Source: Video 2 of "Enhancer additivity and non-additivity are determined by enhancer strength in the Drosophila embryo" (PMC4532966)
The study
The authors film transcription live in early Drosophila embryos carrying BAC transgenes of the hunchback, knirps or snail locus, with both the primary and shadow enhancers or with one replaced, to test how two enhancers act on one promoter.

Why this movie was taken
It shows the knirps BAC reporter over early development. The caption names no enhancer deletion, so this is presumably the version with both enhancers. The knirps coding sequence is replaced by a yellow reporter with 24 MS2 stem loops. Green is maternally supplied MCP::GFP, which is present throughout the embryo and binds the MS2 loops in nascent RNA, so bright foci mark active transcription. Red is histone (Histone-RFP), marking nuclei. Single panel, maximum projection, from nuclear cycle 10 to gastrulation; anterior left, "ventral view down". The printed clock gives minutes since imaging began (0 to 93 min over 258 frames, about 22 s per frame if evenly spaced). No scale given for this movie.

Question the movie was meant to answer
Where and when is the knirps reporter transcribed in the early embryo, and how does this change over time?

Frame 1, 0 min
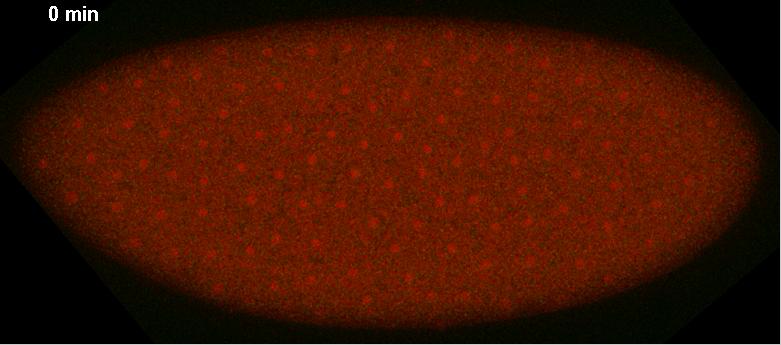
The embryo is a syncytium: its nuclei share one cytoplasm and divide rapidly and almost synchronously, doubling each cycle until membranes enclose them in cycle 14. They read graded maternal and gap factors directly. In other work on knirps, Bicoid and Caudal activate the gene, while Hunchback limits its abdominal band in front and Giant and Tailless limit it behind; Krüppel, the neighbour in front, is itself repressed by Knirps rather than repressing it (PMC2760955). Primary and shadow enhancers both feed its promoter, and the study asks how they share that work. Here the yellow reporter stands in for knirps. As polymerases transcribe it, MCP::GFP gathers on the nascent MS2 loops, so a focus reports transcription in progress at that locus, not accumulated mRNA or Knirps protein.

The embryo is now at about nuclear cycle 10, with nuclei recently arrived at the cortex. Histone-RFP marks small, widely spaced nuclei from pole to pole, and a strong cytoplasmic haze suggests a large maternal histone pool not yet packed into chromatin. Their compactness could mean condensed chromosomes, but one frame cannot settle the mitotic phase. No MCP::GFP focus stands out, even in the posterior close-up, so the reporter is silent or below detection. That fits a genome still largely quiet, with cycles probably too short for much transcription.

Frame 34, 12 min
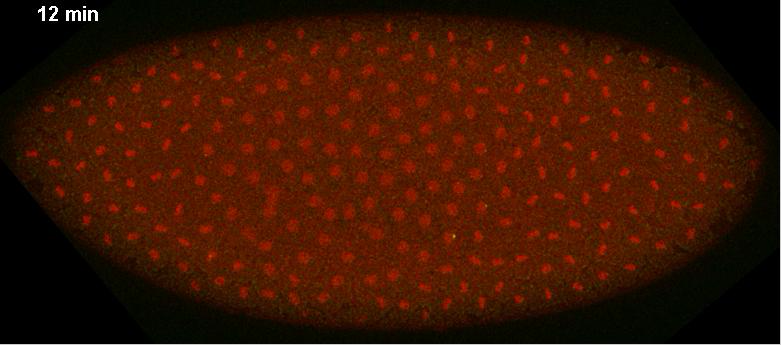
The knirps reporter starts firing within the first minute or two, already in cycle 10. Posterior nuclei re-formed after the previous mitosis, swelling by 2 min without doubling, and one of them, at about 80% of embryo length, carried a clear MCP::GFP focus from about 1 to 2.5 min; a second, weaker focus lit nearer mid-embryo at about 3 min. Both were gone as chromatin condensed by 4 min, and daughter sets had separated by 6 min.

In the short cycle 11 interphase that followed, foci rose within about two minutes to roughly a dozen at 10 min, a scattered minority of nuclei from just behind the middle almost to the posterior pole. Activators are therefore probably already sufficient over a broad posterior zone, but each locus has only minutes to start, so firing is sparse and chancy.

Now chromosomes are condensed, many into bars, toward both poles, while mid-embryo nuclei stay round. This mitotic wave probably reflects Cdk1 activation spreading inward. Only two posterior foci remain, those nearest the middle, as expected if condensation halts transcription and nascent RNA is released. An anterior focus or two flickered just before and is too weak to call a head domain. In the anterior half, two nuclei have been joined in a dumbbell since about 11 min, perhaps sisters that never fully separated.

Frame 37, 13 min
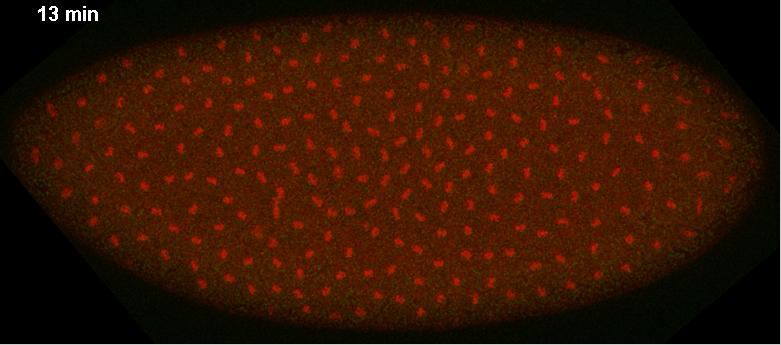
The mitotic wave has reached the middle of the embryo, so virtually every nucleus is now in mitosis, still without an obvious doubling. The round mid-embryo nuclei condensed over about a minute, the central ones last, supporting a trigger that spread from both poles. Most chromosomes form short bars, probably metaphase plates seen edge-on, which would put the spindles parallel to the surface and keep both daughters in the cortical layer. A few figures near the poles look stretched or fainter and may be starting anaphase, but separated sisters are not clear. The joined anterior pair has condensed into a single linked chain of chromatin, so its two lobes enter mitosis still connected.

The knirps reporter is silent everywhere. The brightest MCP::GFP focus, beside a still-rounded nucleus at 12 min, was gone one frame later (about 22 s) as that chromatin became a bar. Such a fast loss fits nascent transcripts being aborted at mitosis, as other fly work reports, though polymerases already finishing could look similar. Each daughter nucleus must therefore restart transcription next interphase.

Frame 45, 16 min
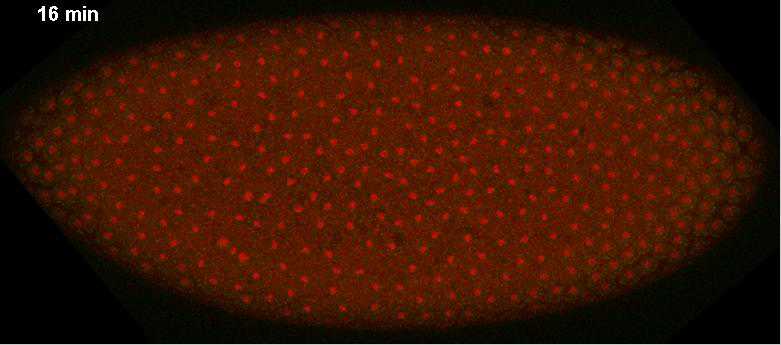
The syncytium has completed mitosis 11 by the earlier count, entering cycle 12 with about twice as many nuclei. Anaphase began near the poles just after the last note and reached the middle about two minutes later, so chromosome segregation follows the same inward order as condensation, probably because each region exits on its own Cdk1 timing. Sister sets separated side by side within the cortical layer, supporting spindles parallel to the surface. The linked anterior pair divided late: its chain has drawn into two large bright masses, and a few compact, bright masses lie just beside it. Their lobes were already joined before this mitosis, so a segregation fault in the division before is the likelier origin.

Most chromatin remains small and compact, as in telophase. Recovery is furthest along at the posterior end, where rounded MCP::GFP haloes surrounded the chromatin by 15 min; the anterior end followed. They may be re-forming nuclei or cytoplasm bulging over them. These broad haloes are not transcription foci: no knirps reporter focus stands out anywhere, consistent with each daughter locus needing to restart.

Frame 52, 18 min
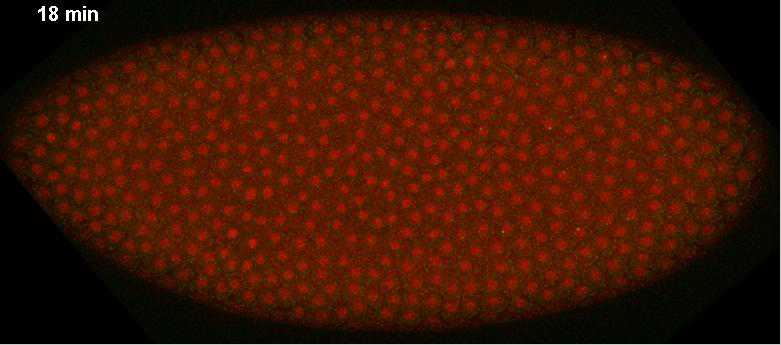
The syncytium is now in interphase of cycle 12, and the knirps reporter has restarted within about two minutes of its nuclei being compact telophase figures. Histone-RFP spreads into larger, rounder, dimmer discs as chromatin decondenses, beginning toward the poles and reaching the middle last. The order of mitotic entry is thus kept through exit. Two nuclei in the late-dividing anterior group remain brighter than their neighbours, so their delay or possible segregation fault has not resolved.

One MCP::GFP focus appeared near the posterior flank by 17 min and persisted; by 18 min about half a dozen nuclei carry one. All lie in the posterior half, short of the pole, where knirps forms its abdominal band, and no anterior focus stands out. Most nuclei there are still dark, probably because loci restart at variable times and need several loop-bearing transcripts to become visible. The missing polar foci would fit Tailless repression, but so few foci cannot define a boundary.

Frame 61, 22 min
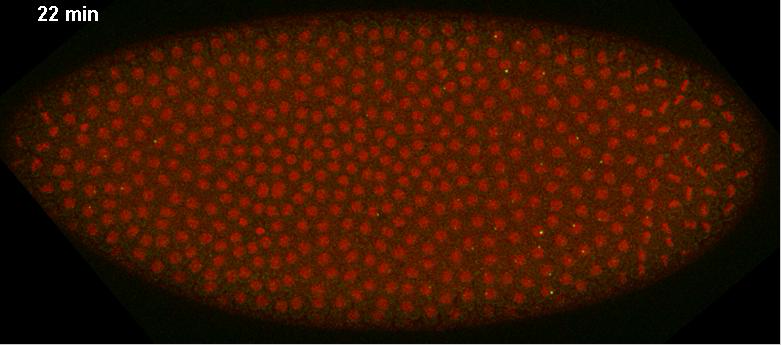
The syncytium uses cycle 12 interphase to widen knirps reporter transcription, then starts mitosis 12 from its ends. Posterior MCP::GFP foci rise from about half a dozen to nearly twenty, scattered from just behind the middle to about 80% of embryo length. In cycle 11 a few reached almost 90%, so the rear limit appears to have drawn forward, perhaps as posterior repressors accumulate, although so few foci make this only suggestive. Several persist for minutes, so these loci sustain or repeatedly renew initiation. Most neighbours stay dark, probably because activation is still chancy in so short an interphase.

An anterior group now joins them: one focus appears by 19 min and persists, a second is clear by 20 min, and a few lie nearby. This weakly resembles the known head domain, where Bicoid probably activates knirps. Between the two zones nuclei are almost all silent, as gap repression would predict.

Posterior-end nuclei, round at 21 min, are mostly bar-shaped a minute later, with the anterior tip also condensing. The active zones are still mostly in interphase, though one strong posterior focus has already dimmed, perhaps from a burst ending or approaching mitosis. In the abnormal anterior group, the two masses from the linked pair have become oversized nuclei, and another nucleus nearby remains compact and bright.

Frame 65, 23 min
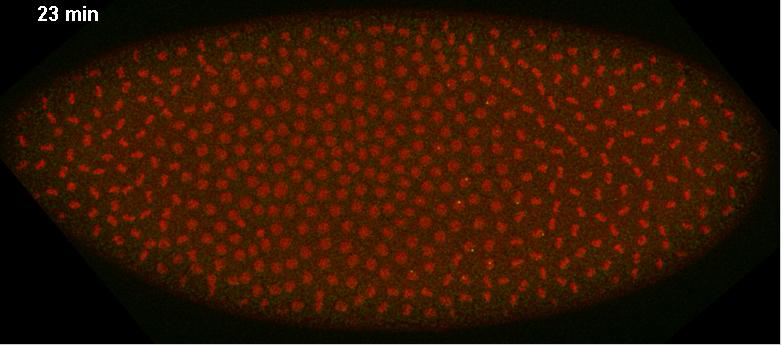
The syncytium is switching off knirps reporter transcription as mitosis 12 moves inward, so the pattern now reflects cell-cycle timing as much as gap-gene input. Over about 90 s both condensation fronts advanced by roughly 15% of embryo length, turning round nuclei into metaphase-like bars, while mid-embryo nuclei remain in interphase. Such progressive entry fits a travelling wave of Cdk1 activation; no clear sister separation is visible yet.

MCP::GFP foci disappear as the fronts pass. In the posterior band, one focus held steady, then vanished within a frame as its chromatin became a bar. The strongest, a little further inward, persisted longer and is now fading as its nucleus compacts. This supports locus-by-locus shutdown at mitotic entry. The anterior foci have also gone.

The surviving foci lie just ahead of the posterior front, and a few newly appeared there. The active zone's apparent move toward the middle is therefore probably not a shift in the knirps domain: its posterior part was silenced first, while its anterior edge still fires.

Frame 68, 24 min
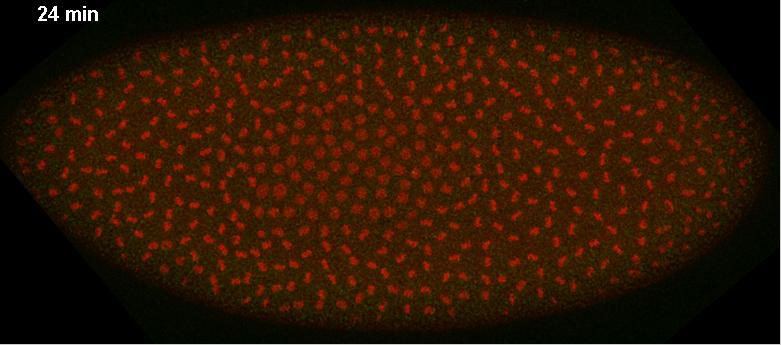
The syncytium has silenced the knirps reporter and is starting to segregate chromosomes at its ends while its middle is still entering mitosis 12. In about a minute the condensation fronts shrank the remaining round nuclei to an oval patch slightly anterior of the middle, closing in from the flanks as well as the poles. At the posterior end, small, closely spaced chromatin pairs suggest anaphase has begun, with a few similar figures at the anterior tip. Mitotic exit is therefore probably following the same inward order as entry.

The handful of MCP::GFP foci ahead of the posterior front dropped to one clear focus within a frame, although several host nuclei were still roundish. Shutdown may thus begin during early condensation, before metaphase bars form. The last focus held about 45 s longer, then vanished as chromatin around it became bars. This supports the mitotic explanation for the active zone's apparent shift.

Two oversized nuclei in the abnormal anterior group remain round, possibly carrying extra DNA from the suspected segregation fault.

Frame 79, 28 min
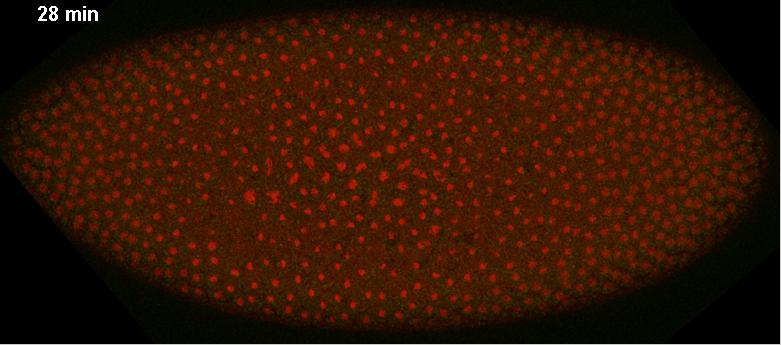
The syncytium is finishing mitosis 12, and its ends have entered cycle 13 interphase with roughly twice as many nuclei. Anaphase swept inward: bars split into small paired daughters toward the poles by about 26 min, when the middle was only just reaching metaphase. Pole nuclei have since swelled into rounder, dimmer discs, the posterior end leading again, while flanking chromatin is still compact, as in telophase. Each region thus probably spends a few minutes in mitosis on its own local clock, with exit following the order of entry.

A central patch slightly anterior of the middle still holds larger, brighter or stretched chromatin. Many of these were the last to condense, so late anaphase is the simplest reading, although some may be failing to segregate. The abnormal anterior group has condensed too but remains as irregular, oversized masses, strengthening the case for excess DNA.

No knirps reporter focus stands out, even in the re-formed posterior nuclei, so loci there have not yet visibly restarted.

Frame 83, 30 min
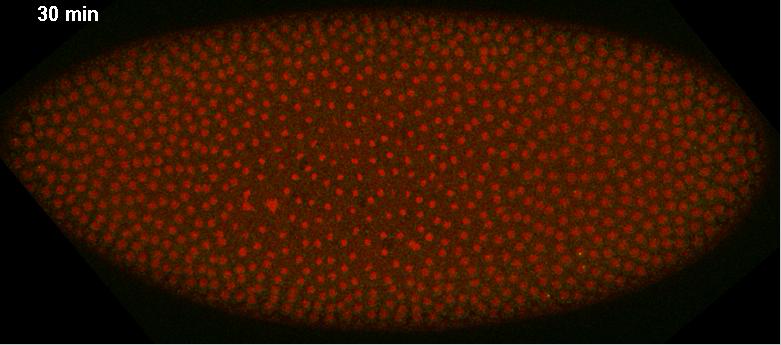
The syncytium has completed mitosis 12, and the knirps reporter is restarting in early cycle 13. In the central patch, the large and stretched chromatin masses resolved into small paired daughters within about one frame, so most were normal late divisions rather than failures. Decondensation then moved inward, and only mid-embryo nuclei are still small and bright. One long anterior figure also separated into two sets, but its two oversized neighbours did not: one became lobes joined by a strand, probably a chromatin bridge, and the other remains a clump. This supports a persistent segregation defect.

Two MCP::GFP foci became faintly visible about 20 s ago and are now clear on one posterior flank, short of the pole, where nuclei have swelled into discs. Posterior-end nuclei re-formed earlier yet show no clear focus, so interphase time alone probably does not set where the reporter restarts. That fits polar repression, though two foci are few, and no head focus is evident.

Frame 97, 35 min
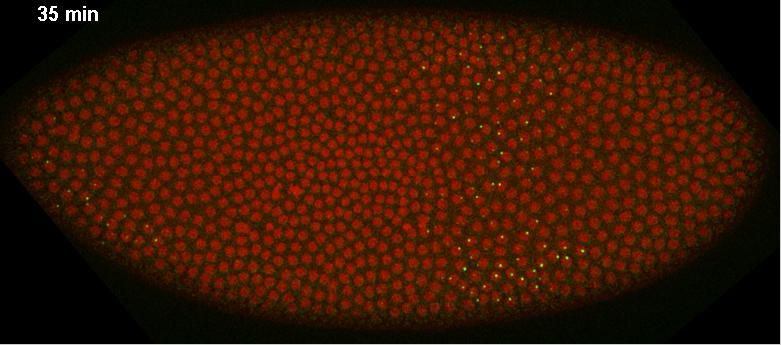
The syncytium now uses its longer cycle 13 interphase to resolve the knirps reporter into two recognizable domains. In five minutes the two posterior foci became about sixty to seventy, forming a loose band across the embryo from just behind the middle to about three-quarters of its length. The flank where the first foci appeared led: by 31 min it held more than half of them, the opposite flank followed within about a minute, and the centre was bridged by 32–33 min. Both flanks decondensed almost together, so mitotic exit alone probably does not explain that lead. Several foci stay lit over successive frames, yet many neighbours inside the band remain dark, so activation is still uneven.

An anterior group on the same flank, starting within a minute of the last note, now numbers roughly eight to ten. Its recurrence since cycle 12 strengthens the head-domain reading.

Mid-embryo nuclei have decondensed into discs but stay almost silent, as does the posterior end. Cell-cycle delay alone therefore no longer explains the gaps; repression by Hunchback in front and by Tailless or Giant behind is likely.

The abnormal anterior masses dimmed but remain irregular and unresolved.

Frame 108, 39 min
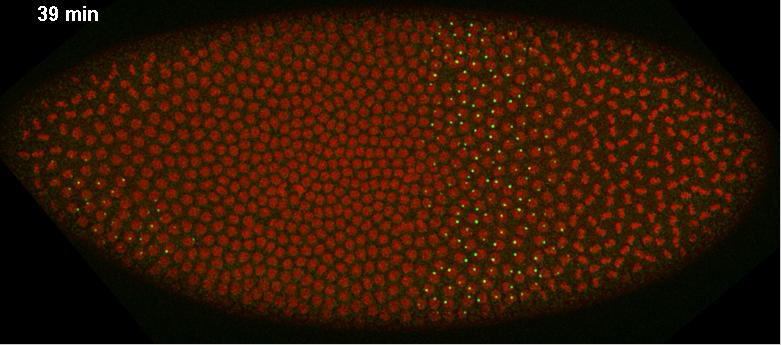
The knirps reporter reaches its fullest cycle 13 output just as mitosis 13 begins. In the abdominal band, MCP::GFP foci multiply and brighten until about 37–38 min, filling most of the dark gaps. More loci have therefore started, and each probably carries more polymerases. Most active nuclei show a single focus, as expected for one transgene copy.

The band's front edge is now fairly sharp, just behind mid-embryo, with still-interphase nuclei ahead of it almost silent; gap repression such as Hunchback's probably sets this limit. Behind the band, nuclei were round and dark before condensing, so mitosis alone did not create the rear border.

The head group also fills in but stays on one flank, perhaps the ventral side, where knirps's head domain is known to be strong.

Condensation began at the posterior end near 37 min, and bars now reach the band's rear margin. The anterior tip follows, and foci closest to it have disappeared, while most of the band still fires.

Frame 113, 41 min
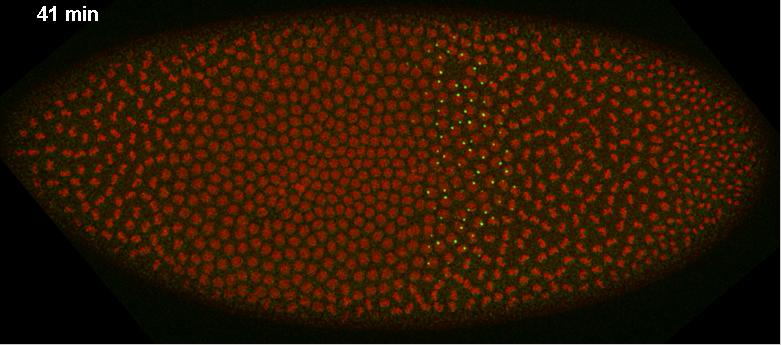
The syncytium is shutting off the knirps reporter as mitosis 13 sweeps through both domains, trimming the abdominal band from behind. In just under two minutes, condensation advanced forward through the band and its rear edge retreated by roughly 6% of embryo length. Flank nuclei condensed early too, and MCP::GFP foci disappeared from one flank while the centre of the band kept firing. The head group faded over about a minute and is gone, its nuclei now mostly bars.

The band's front edge, by contrast, has hardly moved. Nuclei just ahead of it remain round and interphase-like yet almost silent, so this boundary comes from position rather than mitosis, supporting gap repression. The narrowing therefore probably reflects cell-cycle timing, not a refined knirps pattern.

At the posterior end, bars have become small, crowded paired daughters, so anaphase has begun there roughly three to four minutes after condensation. The middle has yet to condense, and the abnormal anterior mass remains irregular.

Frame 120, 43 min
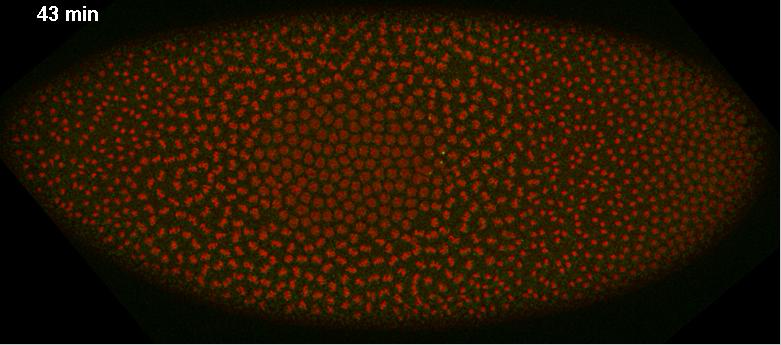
The syncytium has almost silenced the knirps reporter as mitosis 13 closes in on the middle, while its posterior end is already leaving mitosis. MCP::GFP foci fell from about seventy to a handful in roughly two and a half minutes, lost from the flanks and rear first. The last, dim ones sit at the centre of the band's front edge, beside the remaining patch of round nuclei. That patch is still interphase-like yet almost dark, so the front limit held until shutdown. This strengthens the case for positional repression rather than mitotic timing.

Anaphase swept forward over about a fifth of embryo length, turning bars into paired daughters through the posterior third, with a similar, later change at the anterior tip. Posterior-end chromatin has started to swell and dim, so decondensation there began about two minutes after anaphase, probably as Cdk1 activity falls locally. No focus has restarted in these daughters, which are entering cycle 14 by the earlier count.

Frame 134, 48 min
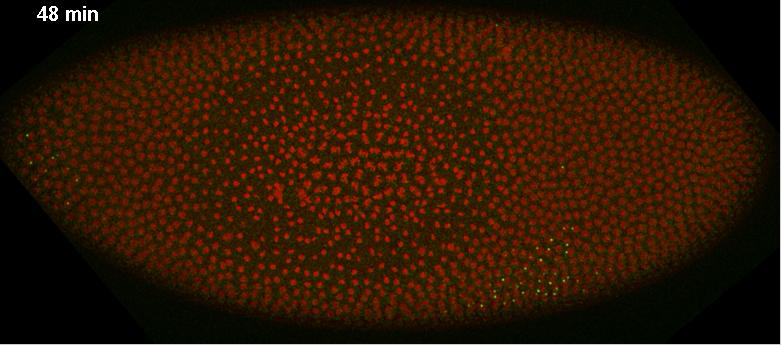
The syncytium has almost finished mitosis 13, and the knirps reporter is already restarting in cycle 14 nuclei while the middle is still dividing. The last MCP::GFP foci were gone within about a minute. The central patch then condensed by about 46 min, and its sisters are only now separating, while the posterior third has re-formed as crowded, dim interphase discs.

The abdominal domain restarts on one flank, the lower and presumably ventral one. Faint foci appeared there at about 46 min and now number roughly twenty, at 60–75% of embryo length. The opposite flank has decondensed similarly but shows barely one focus, so mitotic timing alone may not explain the bias; a dorsoventral input is possible. Posterior-end nuclei re-formed first yet stay dark, again favouring polar repression.

About half a dozen foci have also returned near the anterior tip, supporting the head domain. The band's front edge cannot be judged yet, because nuclei there are only starting to decondense. The abnormal anterior group persists as irregular, bright masses.

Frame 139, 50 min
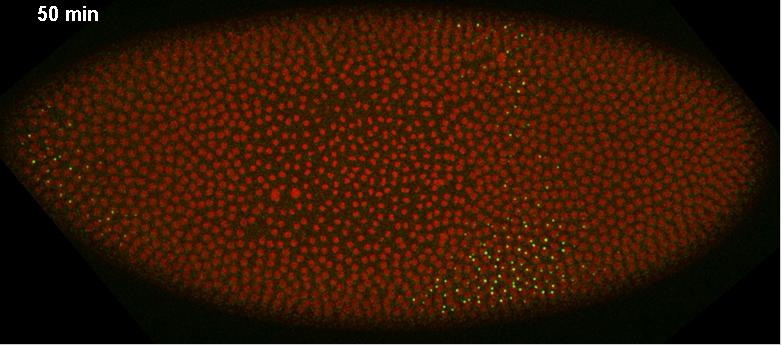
The knirps reporter is rebuilding its abdominal band in cycle 14 as the last mid-embryo nuclei leave mitosis. In under two minutes, MCP::GFP foci on the presumed ventral flank more than doubled and brightened, as expected if more loci start and polymerases accumulate on each. The opposite flank, nearly silent before, now has a dozen or more, with a sparse line of foci joining the two. The flank bias was therefore partly a delay of a minute or more, yet the two flanks had decondensed within about half a minute of each other, so mitotic exit explains only some of it; a dorsoventral input on the timing or likelihood of firing remains possible.

The young band is bowed: foci reach further forward on the flanks than at the centre. Central nuclei have only just gone from separating sisters to small, rounded, still-bright chromatin, so late mitotic exit probably explains the lag.

The head group has grown to about twenty-five foci, many of them faint, extending back along the same flank. The abnormal anterior masses have rounded into two oversized nuclei, so they re-form after mitosis despite probable excess DNA. Just beside them, blurred chromatin faded and left a nucleus-free gap, probably nuclei dropping out of the cortical layer.

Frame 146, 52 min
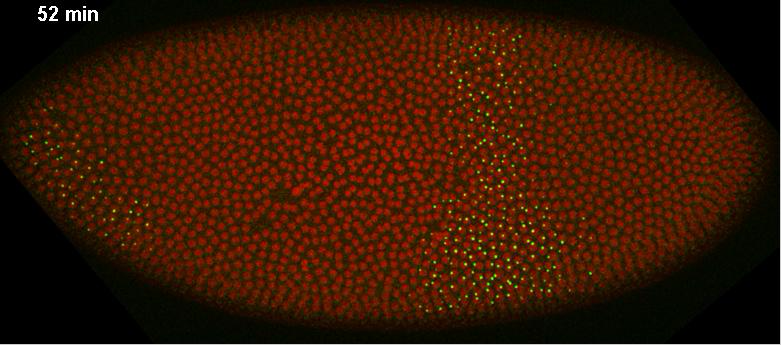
The knirps reporter closes its abdominal band across the embryo as the last mid-embryo nuclei enter cycle 14 interphase. MCP::GFP foci filled the sparse centre over one to two minutes and many brightened, as expected when more loci start and nascent transcripts accumulate. The front edge straightened over the same time that central chromatin went from small and bright to broader discs, supporting late mitotic exit as the cause of the bowing. Nuclei further forward have decondensed too but stay dark, so gap repression again probably sets that limit.

The band is still wider and denser on the presumed ventral flank, with dark nuclei behind it. The head group now forms an oblique strip of about fifty foci along that flank.

The two oversized nuclei drew together; one then disappeared within about a minute, leaving a second gap beside the one that opened earlier, while the other shrank and dimmed. This resembles nuclear fallout, in which fly embryos drop defective nuclei into the yolk, so their re-formation after mitosis was short-lived; the sinking itself is not visible in this projection.

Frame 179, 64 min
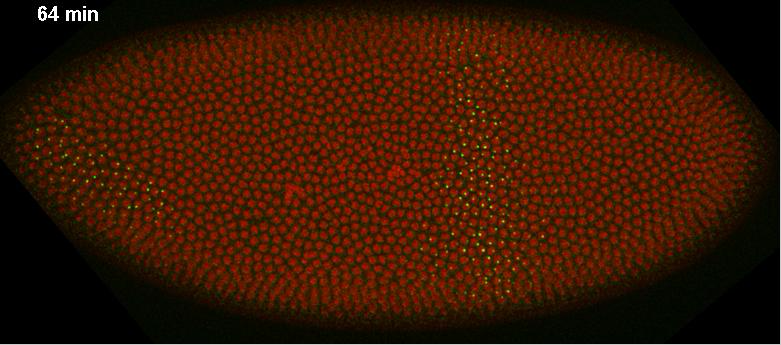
The syncytium stays in cycle 14 interphase, now longer than the earlier ones, and the knirps reporter passes from filling its abdominal band to refining and weakening it. MCP::GFP foci filled the band until about 54–56 min, reaching roughly 260, then it narrowed: the rear edge drew forward by about 3–5% of embryo length all along the band, and the forward bulge on the presumed ventral flank went too. By 64 min a straighter, slimmer band remains, with about half the foci, many of them dimmer.

No chromatin condenses, so unlike the cycle 13 narrowing this is probably gap-factor regulation. In other work Giant, expressed just behind, represses knirps and draws its rear border forward, while Hunchback represses it in front (PMC2760955), which fits losses mainly from the rear. The dimmer survivors probably carry fewer polymerases. Head foci stay clear and extend slightly back, arguing against general bleaching and for separate control of the two domains.

The larger anterior gap has closed as neighbouring nuclei spread in, and the smaller one is nearly closed. Bright clumps remain there and, since about 60 min, near mid-embryo, possibly defective nuclei.

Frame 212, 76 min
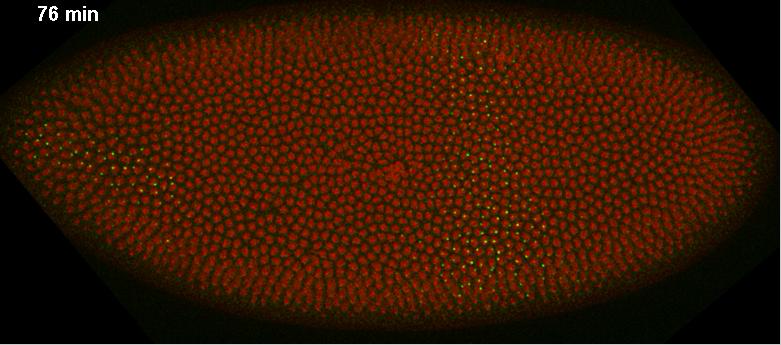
The knirps reporter remains active deep into cycle 14, but its abdominal band falters and then recovers a little, so the weakening noted at 64 min was not a one-way shutdown. MCP::GFP foci fell to about 105 by 70 min, then rose by roughly a quarter, most strongly on the presumed ventral flank, where the band is now widest; the centre and opposite flank are patchier. The foci stayed dim, so more loci fired without each carrying noticeably more polymerases, and output remains far below its peak near 55 min. No chromatin condenses, so mitosis cannot explain the dip. Renewed bursting, or a changed balance of activators and repressors acting through the two enhancers, is possible. Nuclear chromatin kept its sharpness through the dip and head foci did not dim, so blurring or bleaching is unlikely to be the main cause, although nuclei shifting in depth could contribute.

The head strip persists but is now somewhat thinner. Nuclei look slightly smaller face-on and stretched along the flanks, consistent with the elongation known from cellularization; membranes are unlabelled. The anterior clump faded by about 70 min, perhaps through nuclear fallout, while the mid-embryo clump remains.

